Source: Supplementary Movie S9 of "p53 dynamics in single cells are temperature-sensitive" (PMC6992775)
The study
The authors keep human A549 lung carcinoma reporter cells at set temperatures from 33 °C to 41 °C, leave them untreated or damage their DNA with 10 Gy X-rays, and follow p53 in individual living cells by time-lapse fluorescence microscopy.

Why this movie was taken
It is one of two movies (S9 and S10) cited for the 41 °C condition, in which cells were held at 41 °C for 14 h before imaging and kept there during it. The text does not say which of the two shows irradiated and which untreated cells, and the frames carry no label, so the treatment here is unsure. Green is presumably p53 fused to the yellow fluorescent protein mVenus. The cells also carry the nuclear marker H2B-mCerulean, but no second colour is evident in the frames seen. Single panel, 20× objective, one image every 15 min; 97 frames fit the 24 h observation period. No clock or scale bar is visible.

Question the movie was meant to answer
How does the p53 level in individual cells behave over 24 h at 41 °C?

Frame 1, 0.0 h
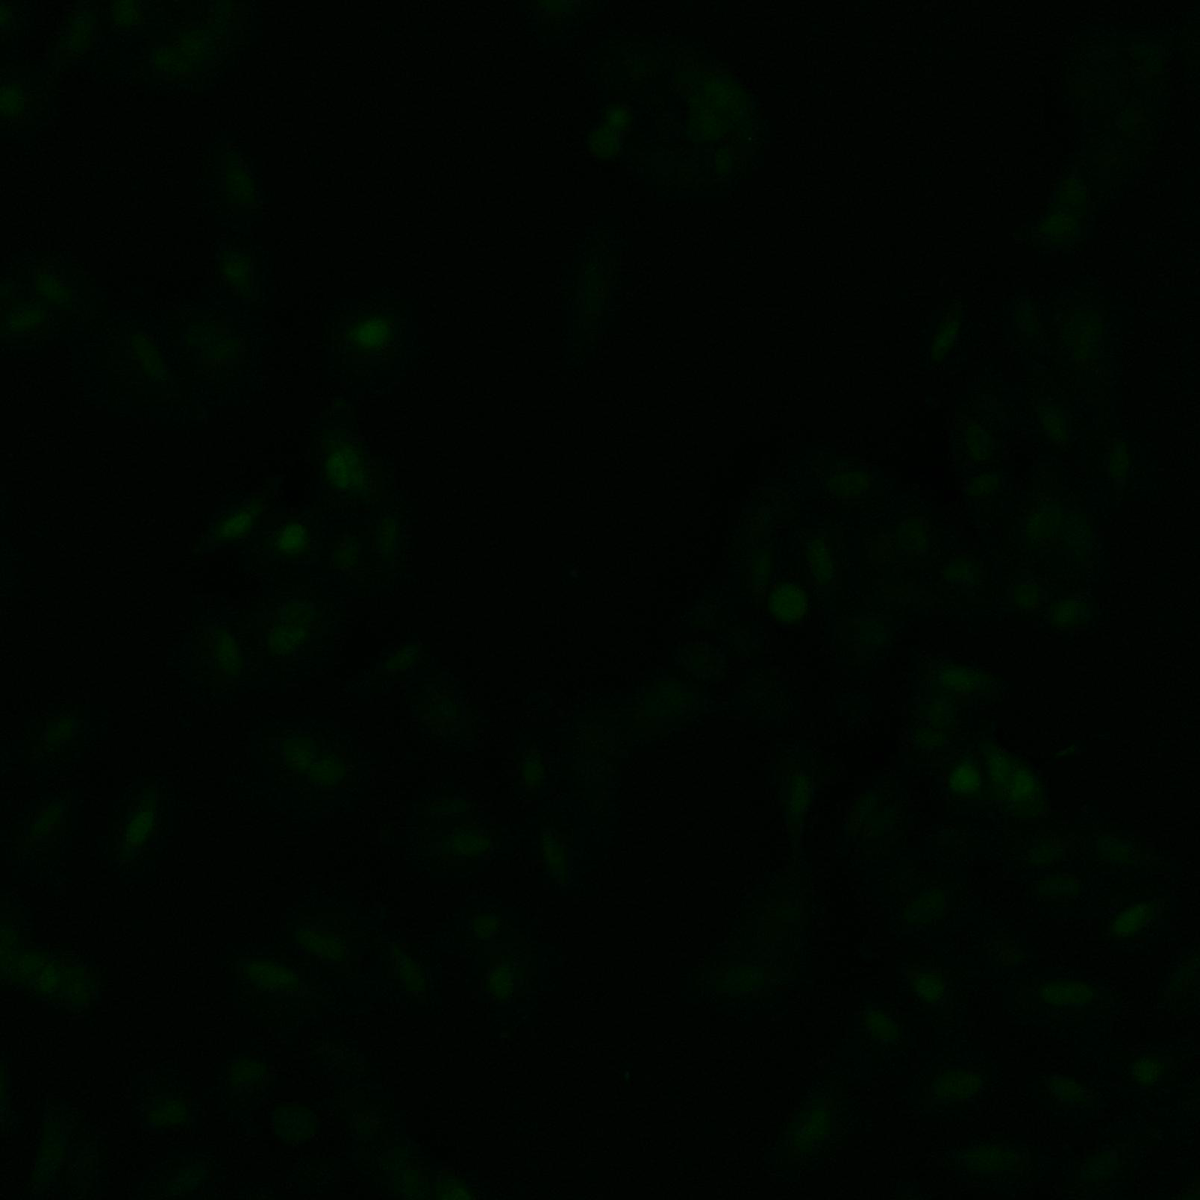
These A549 lung carcinoma cells retain wild-type p53, a transcription factor that is made continuously and normally destroyed within minutes to tens of minutes. MDM2 ubiquitinates p53 for the proteasome, and p53 switches on the MDM2 gene, closing a delayed negative feedback loop. From other work, double-strand breaks activate ATM, which weakens MDM2's hold, so p53 rises and then often falls and rises again in pulses several hours apart. Heat could alter this loop by changing reaction rates, protein folding or DNA repair. The experiment asks how p53 behaves in cells already held at 41 °C for 14 h; whether these were also irradiated is unknown.

At the start, p53-mVenus (presumed) is low throughout the population, barely visible without brightening. Most of what is there sits in oval nuclei above a fainter cytoplasm, as expected for a transcription factor, though some cytoplasmic signal may be autofluorescence. Levels differ clearly between neighbours, probably reflecting different synthesis, cell-cycle stage or spontaneous damage. Most cells remain spread and attached in islands, so prolonged heat has not caused wholesale detachment. At least two round cells, one in the large island and a dimmer one in the lower-left group, are filled evenly with signal, suggesting mitosis after nuclear envelope breakdown, although a dying, rounded cell could look similar.

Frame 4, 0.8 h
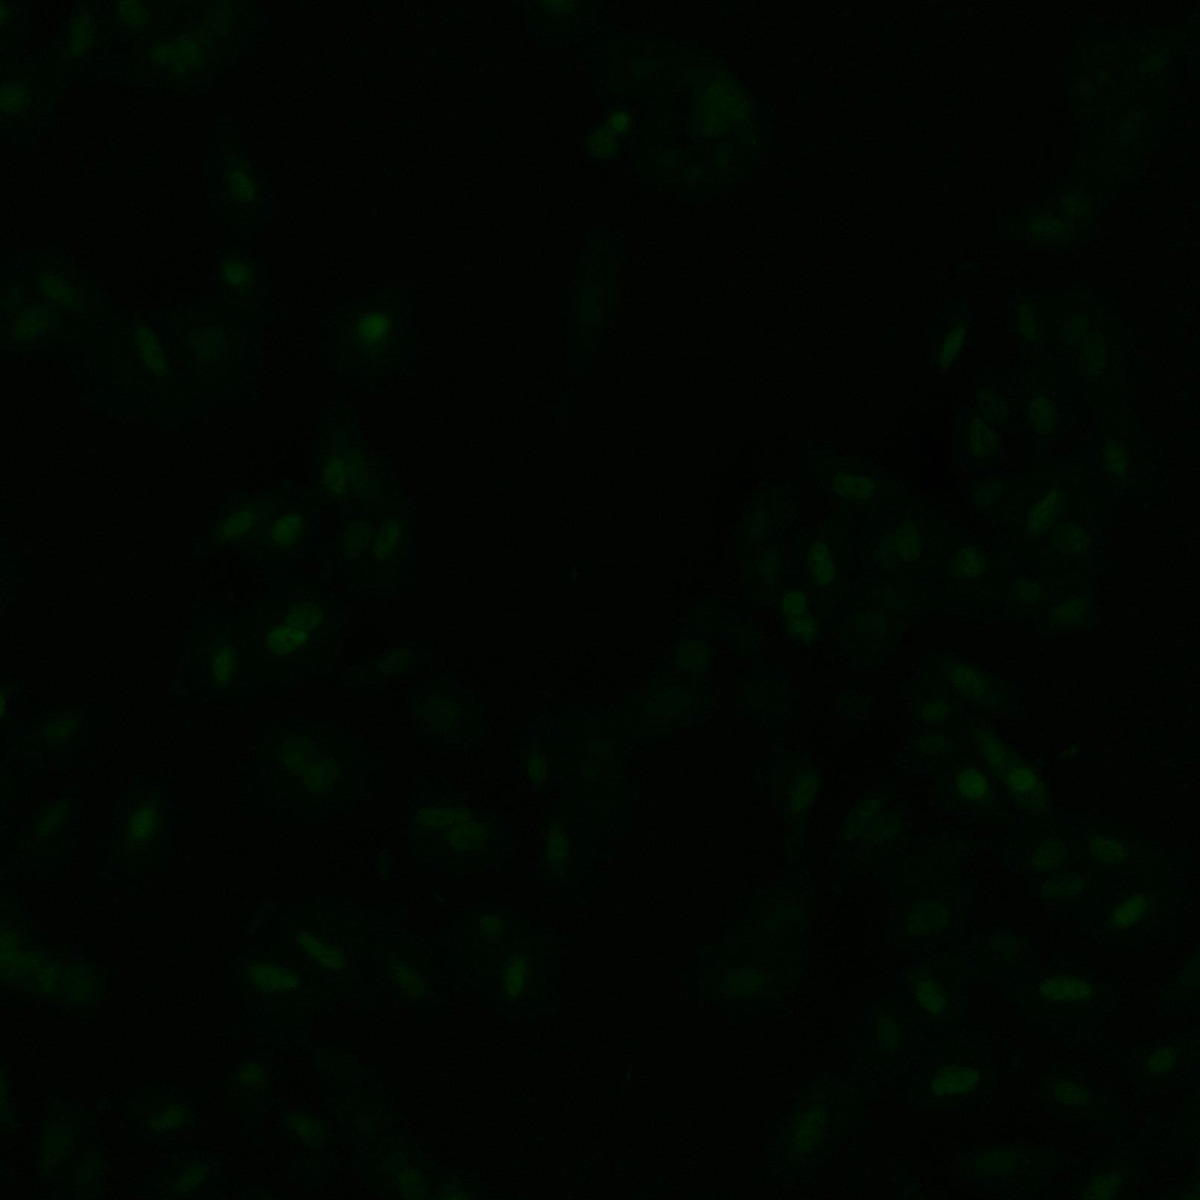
P53 is becoming more concentrated in many nuclei, most clearly in the islands, where nuclei gain signal over their cytoplasm within 45 minutes. Other cells barely change, so the shift is small and uneven. If real, it fits slower MDM2-driven destruction, which lets newly made p53 accumulate quickly. That could be an early damage response, but it cannot reveal whether these cells were irradiated. Nuclear edges and dark, probably nucleolar, gaps also sharpen, so better focus may account for part of the apparent rise.

The round cell in the large island stays single through 0.5 h, then is replaced by two compact, adjacent bodies at 0.8 h. This strengthens the mitosis reading, with cytokinesis probably under way, although early apoptotic fragmentation is not excluded. If it is division, at least some cells can still complete mitosis after more than 14 h at 41 °C. A cell entering mitosis before any irradiation could also finish dividing, so this does not settle the treatment.

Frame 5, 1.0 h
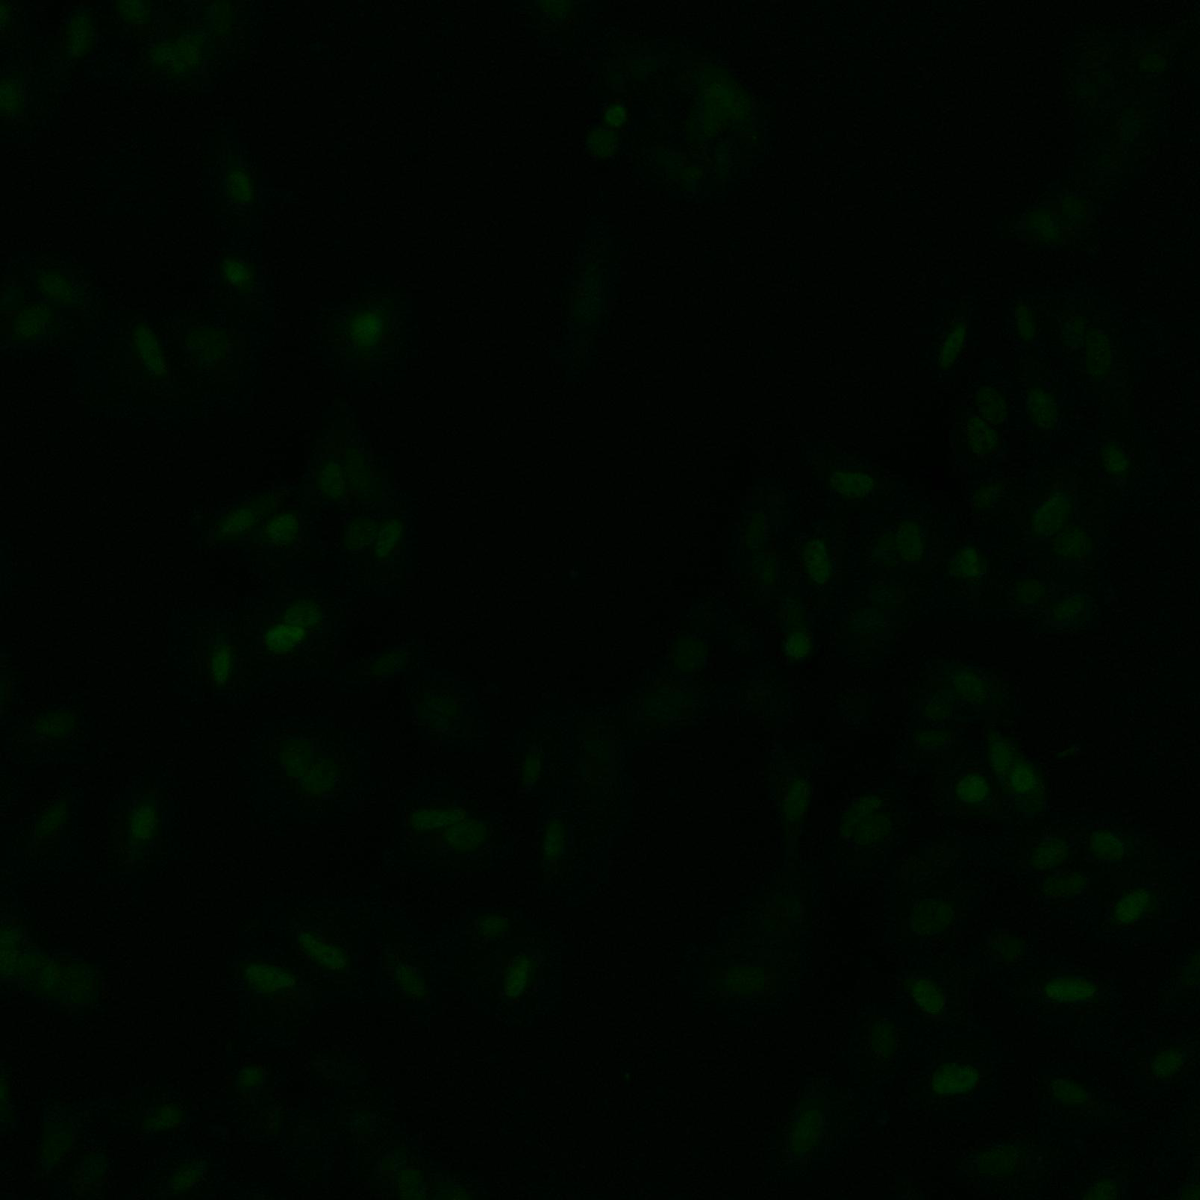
P53 is still creeping upward rather than holding steady. Over these 15 minutes the typical nucleus gains about 4%, roughly the pace of the first 45 minutes, and almost none loses signal. Neighbours that were highest and lowest mostly keep their rank, so there is no sudden surge. Production is probably outrunning MDM2-driven destruction by a small margin in many cells at once, although one interval is short compared with p53 pulses that last hours in other work, and improving focus may still add to the gain.

The paired bodies in the large island continue to fit division. One has already flattened into a dim oval with a nucleus-like outline while its sister stays compact and rounded next to it, as happens when two daughters re-adhere at slightly different times. A stressed, blebbing cell would be less likely to give a second spread body, but p53 alone cannot show that the chromosomes were shared out.

Elsewhere, two adjacent oval nuclei now appear as a rounder, lobed cluster split by dark clefts. They may have shifted over each other inside a binucleate cell; a single misshapen nucleus is also possible, and p53 alone cannot separate these.

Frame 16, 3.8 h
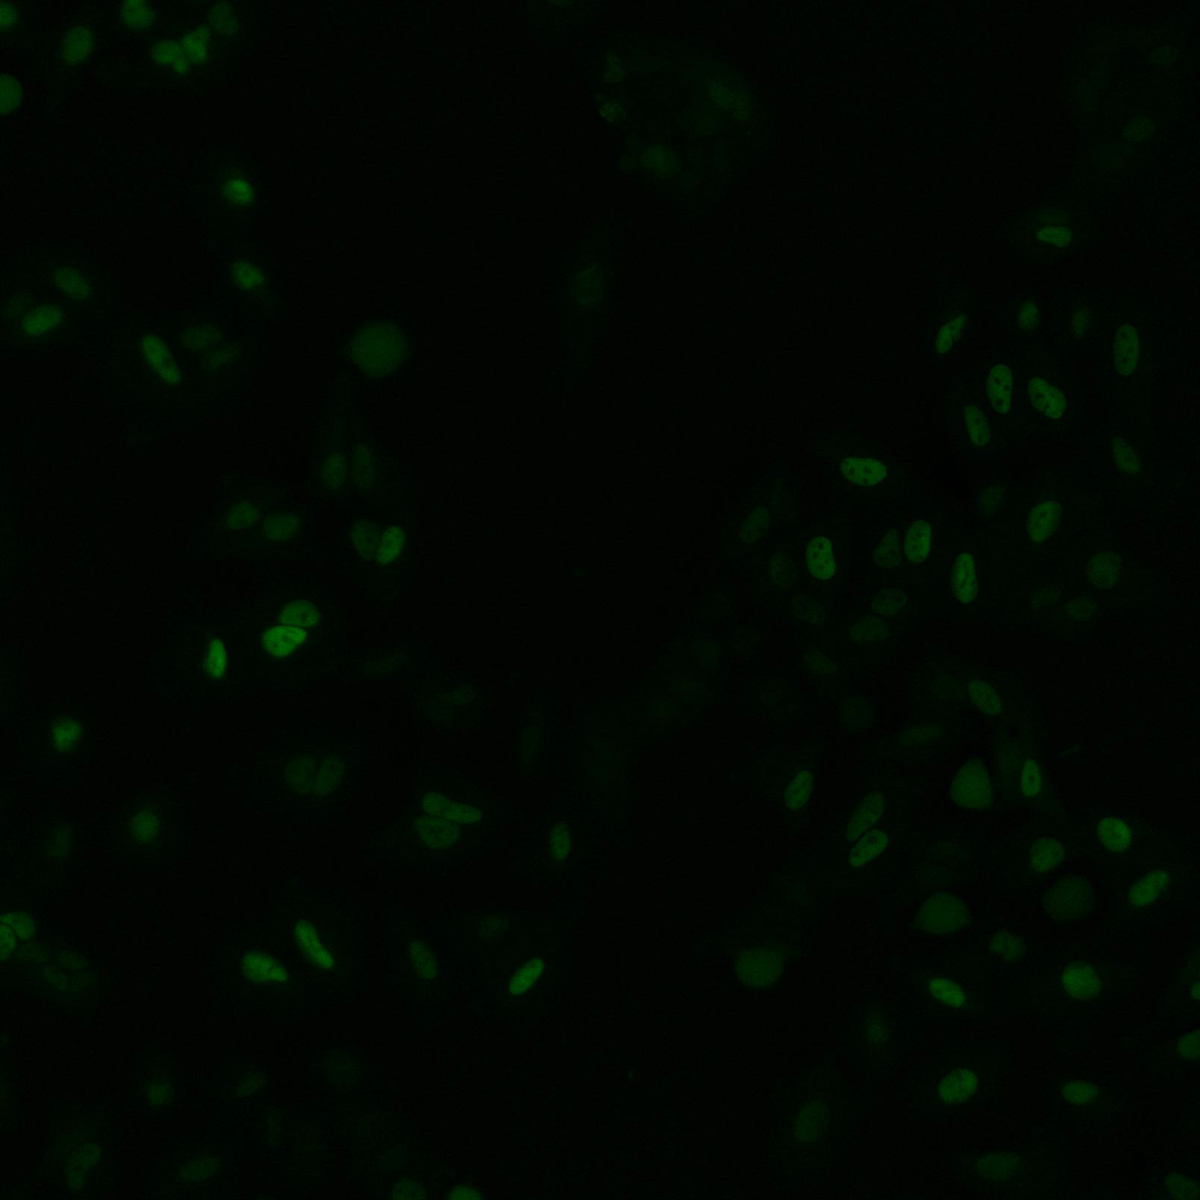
P53 is now accumulating in many cells together. Nuclei brighten gradually to 3.8 h, by about 1.7-fold in the typical nucleus since 1.0 h, without a clear common fall, while a minority stay low. Sharper nucleolar gaps show improving focus, but the steady climb and stronger nucleus-to-cytoplasm contrast suggest real stabilisation, probably through weakened MDM2 control. A shared rise over hours would fit irradiation. Because p53 was still low after 14 h of heat and climbs from the first frames, a trigger close to the start of imaging, such as handling, light or a late step in temperature, is an alternative.

The dividing cell in the large island has become two flattened nuclei side by side by about 1.8 h, so at least one cell completes mitosis at 41 °C.

Several cells have also become large, round and evenly filled by 3.8 h, one of them changing from a compact nuclear signal after 3.2 h. They are probably entering mitosis, with p53 spreading as the nuclear envelope breaks down. After 10 Gy, a G2 checkpoint would normally oppose this, so these cells argue the other way on treatment, unless they are rounding from heat stress or before death.

The lobed cluster has resolved into two separate nuclei, ruling out one misshapen nucleus.

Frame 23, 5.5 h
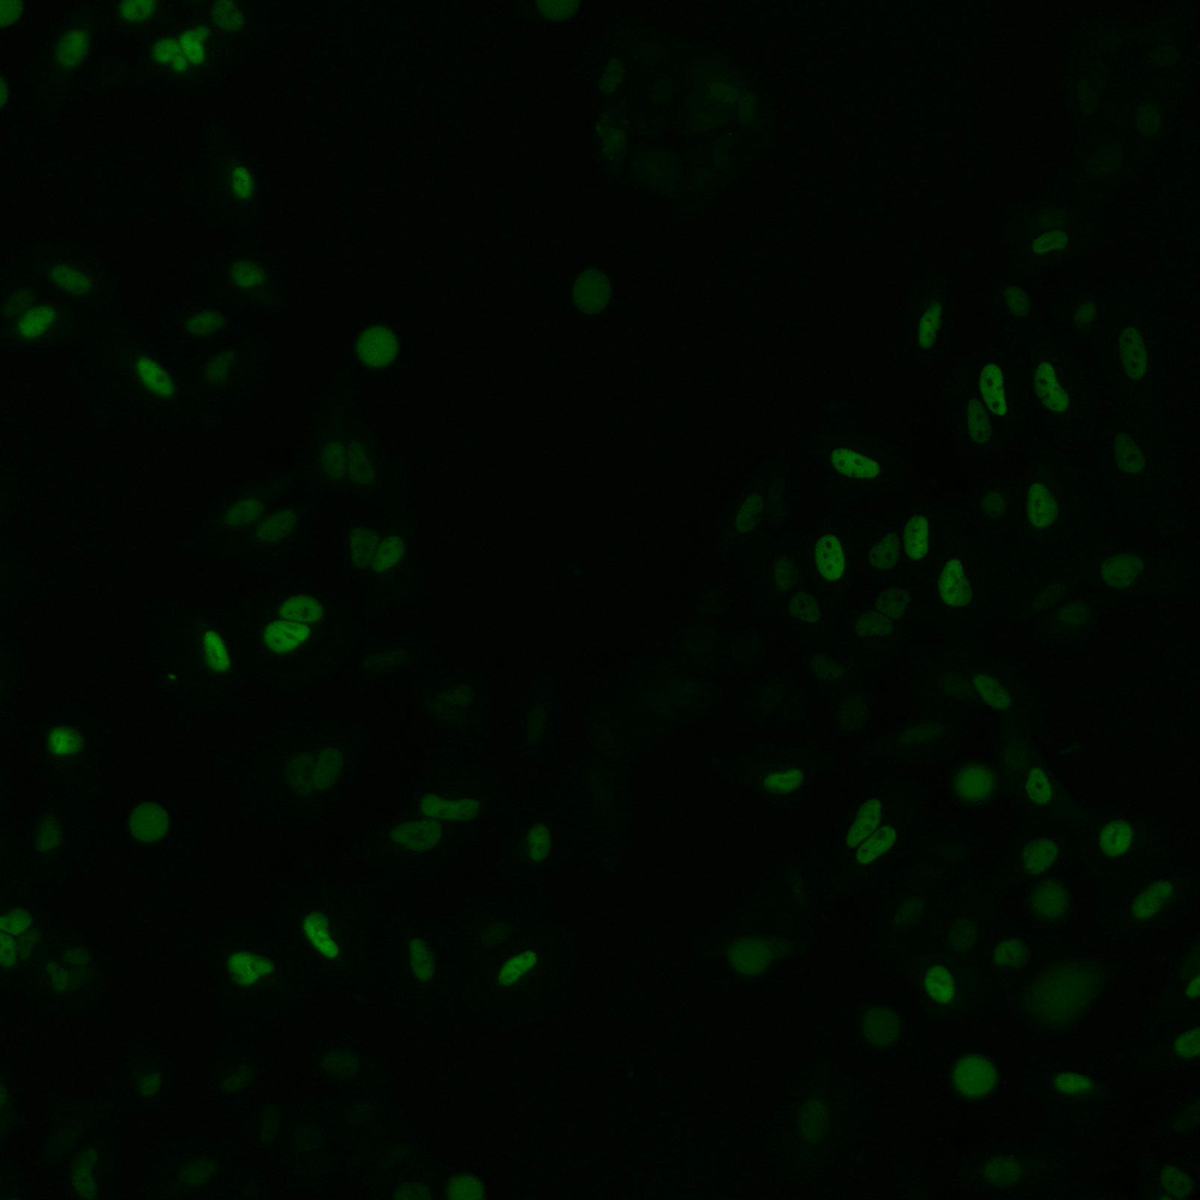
Mitosis is now the best reading of the rounded cells, and a second one completes it at 41 °C. In the lower island a rounded cell compacts by 4.2 h and gives way to two nuclei at 4.5 h, which remain as a dim, separated pair. Others newly enter: p53 leaves a compact nucleus and fills a broad cell within about 15 minutes, then that cell draws into a tight sphere, as expected after nuclear envelope breakdown. Their brightening is mostly compaction. In two isolated spheres the whole-cell signal also climbs by about a fifth to a third by 5.5 h, so some new p53 is probably being added, although rounding can also bring more of the cell into focus.

Several cells stay round for the whole 1.75 h, long for mitosis. Heat may be disturbing spindle assembly and holding the checkpoint on, though some could be dying.

In interphase nuclei p53 is still rising, by about 20% in the typical nucleus, with no common fall. Continued mitotic entry weakens my irradiation reading of the shared rise and leans toward untreated cells, unless the G2 checkpoint is leaky.

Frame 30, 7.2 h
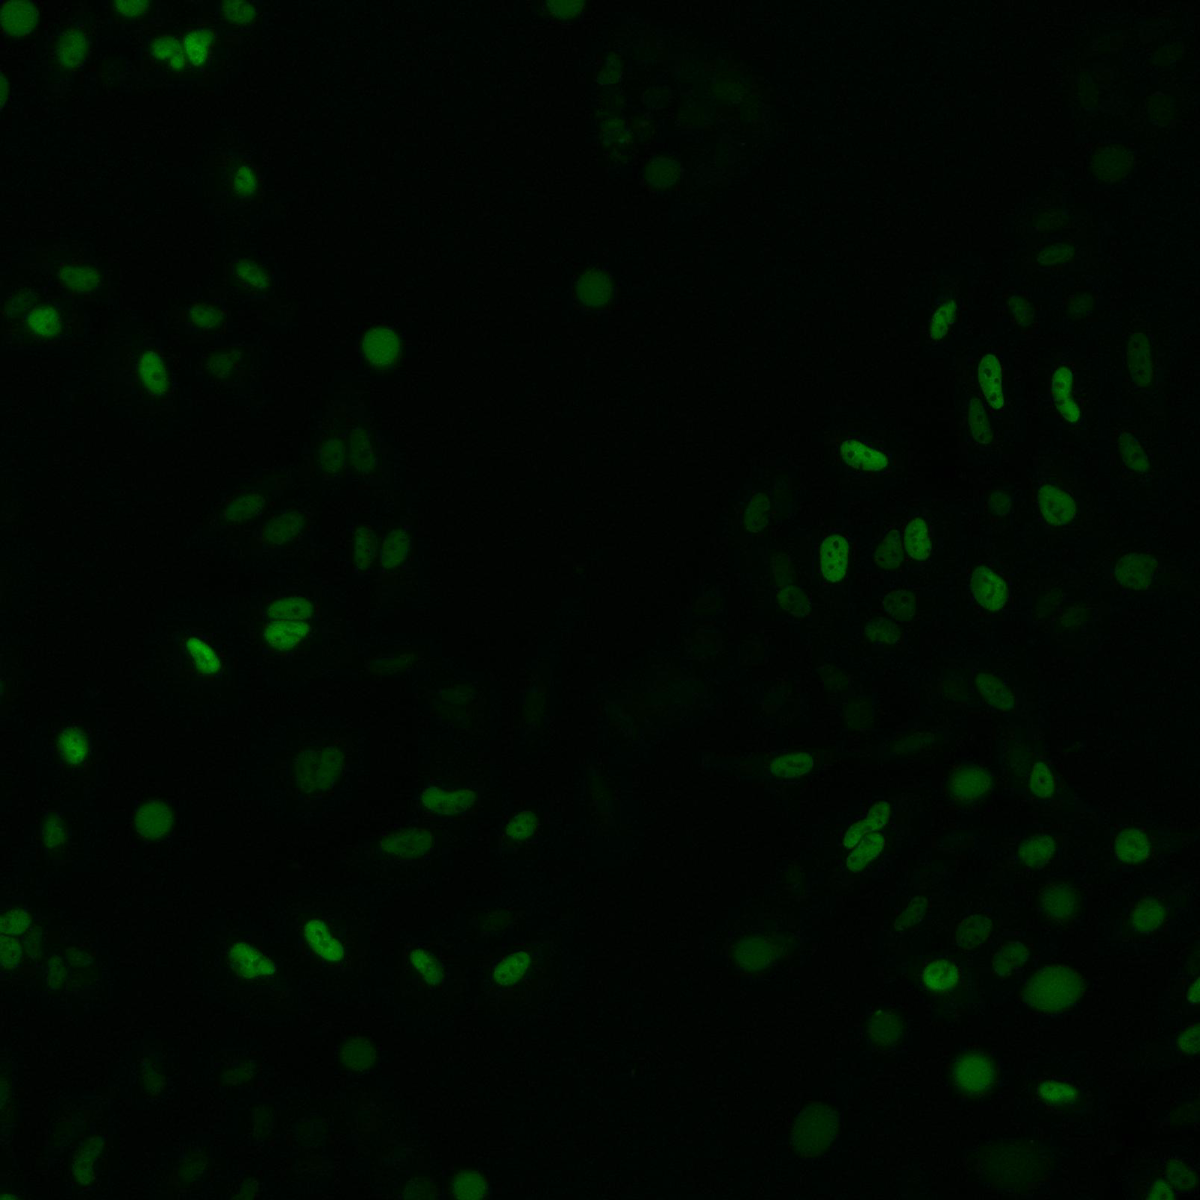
Mitosis appears to be stalling in part of this population: cells keep rounding up, but I see no clear division. Several spheres already round at 5.5 h stay single and evenly filled to 7.2 h, while cells in the sparse lower region and at the edge of the large island newly lose nuclear concentration of p53 and fill out. Entry without exit fits a spindle checkpoint held on by heat-disturbed spindles or centrosomes, although some long-lived spheres may be dying or dead. In two isolated spheres the total p53 signal still climbs by more than a tenth, as living cells making or sparing p53 would show; in other cells, short-lived MDM2 runs down during prolonged mitosis [PMC11821534]. Continued entry also keeps me leaning toward untreated cells.

In interphase nuclei the rise is slowing rather than finished. About half still gain more than 10%, most of the rest hold, and about a tenth, having peaked early, already fall. Production and destruction are therefore approaching balance at a higher level than at the start, each nucleus on its own schedule.

Two bright nuclei pinch into dumbbells, one after 6.5 h, yet keep p53 inside. This is therefore reshaping of an intact nucleus, not division, perhaps from cytoskeletal squeezing or a weakened lamina.

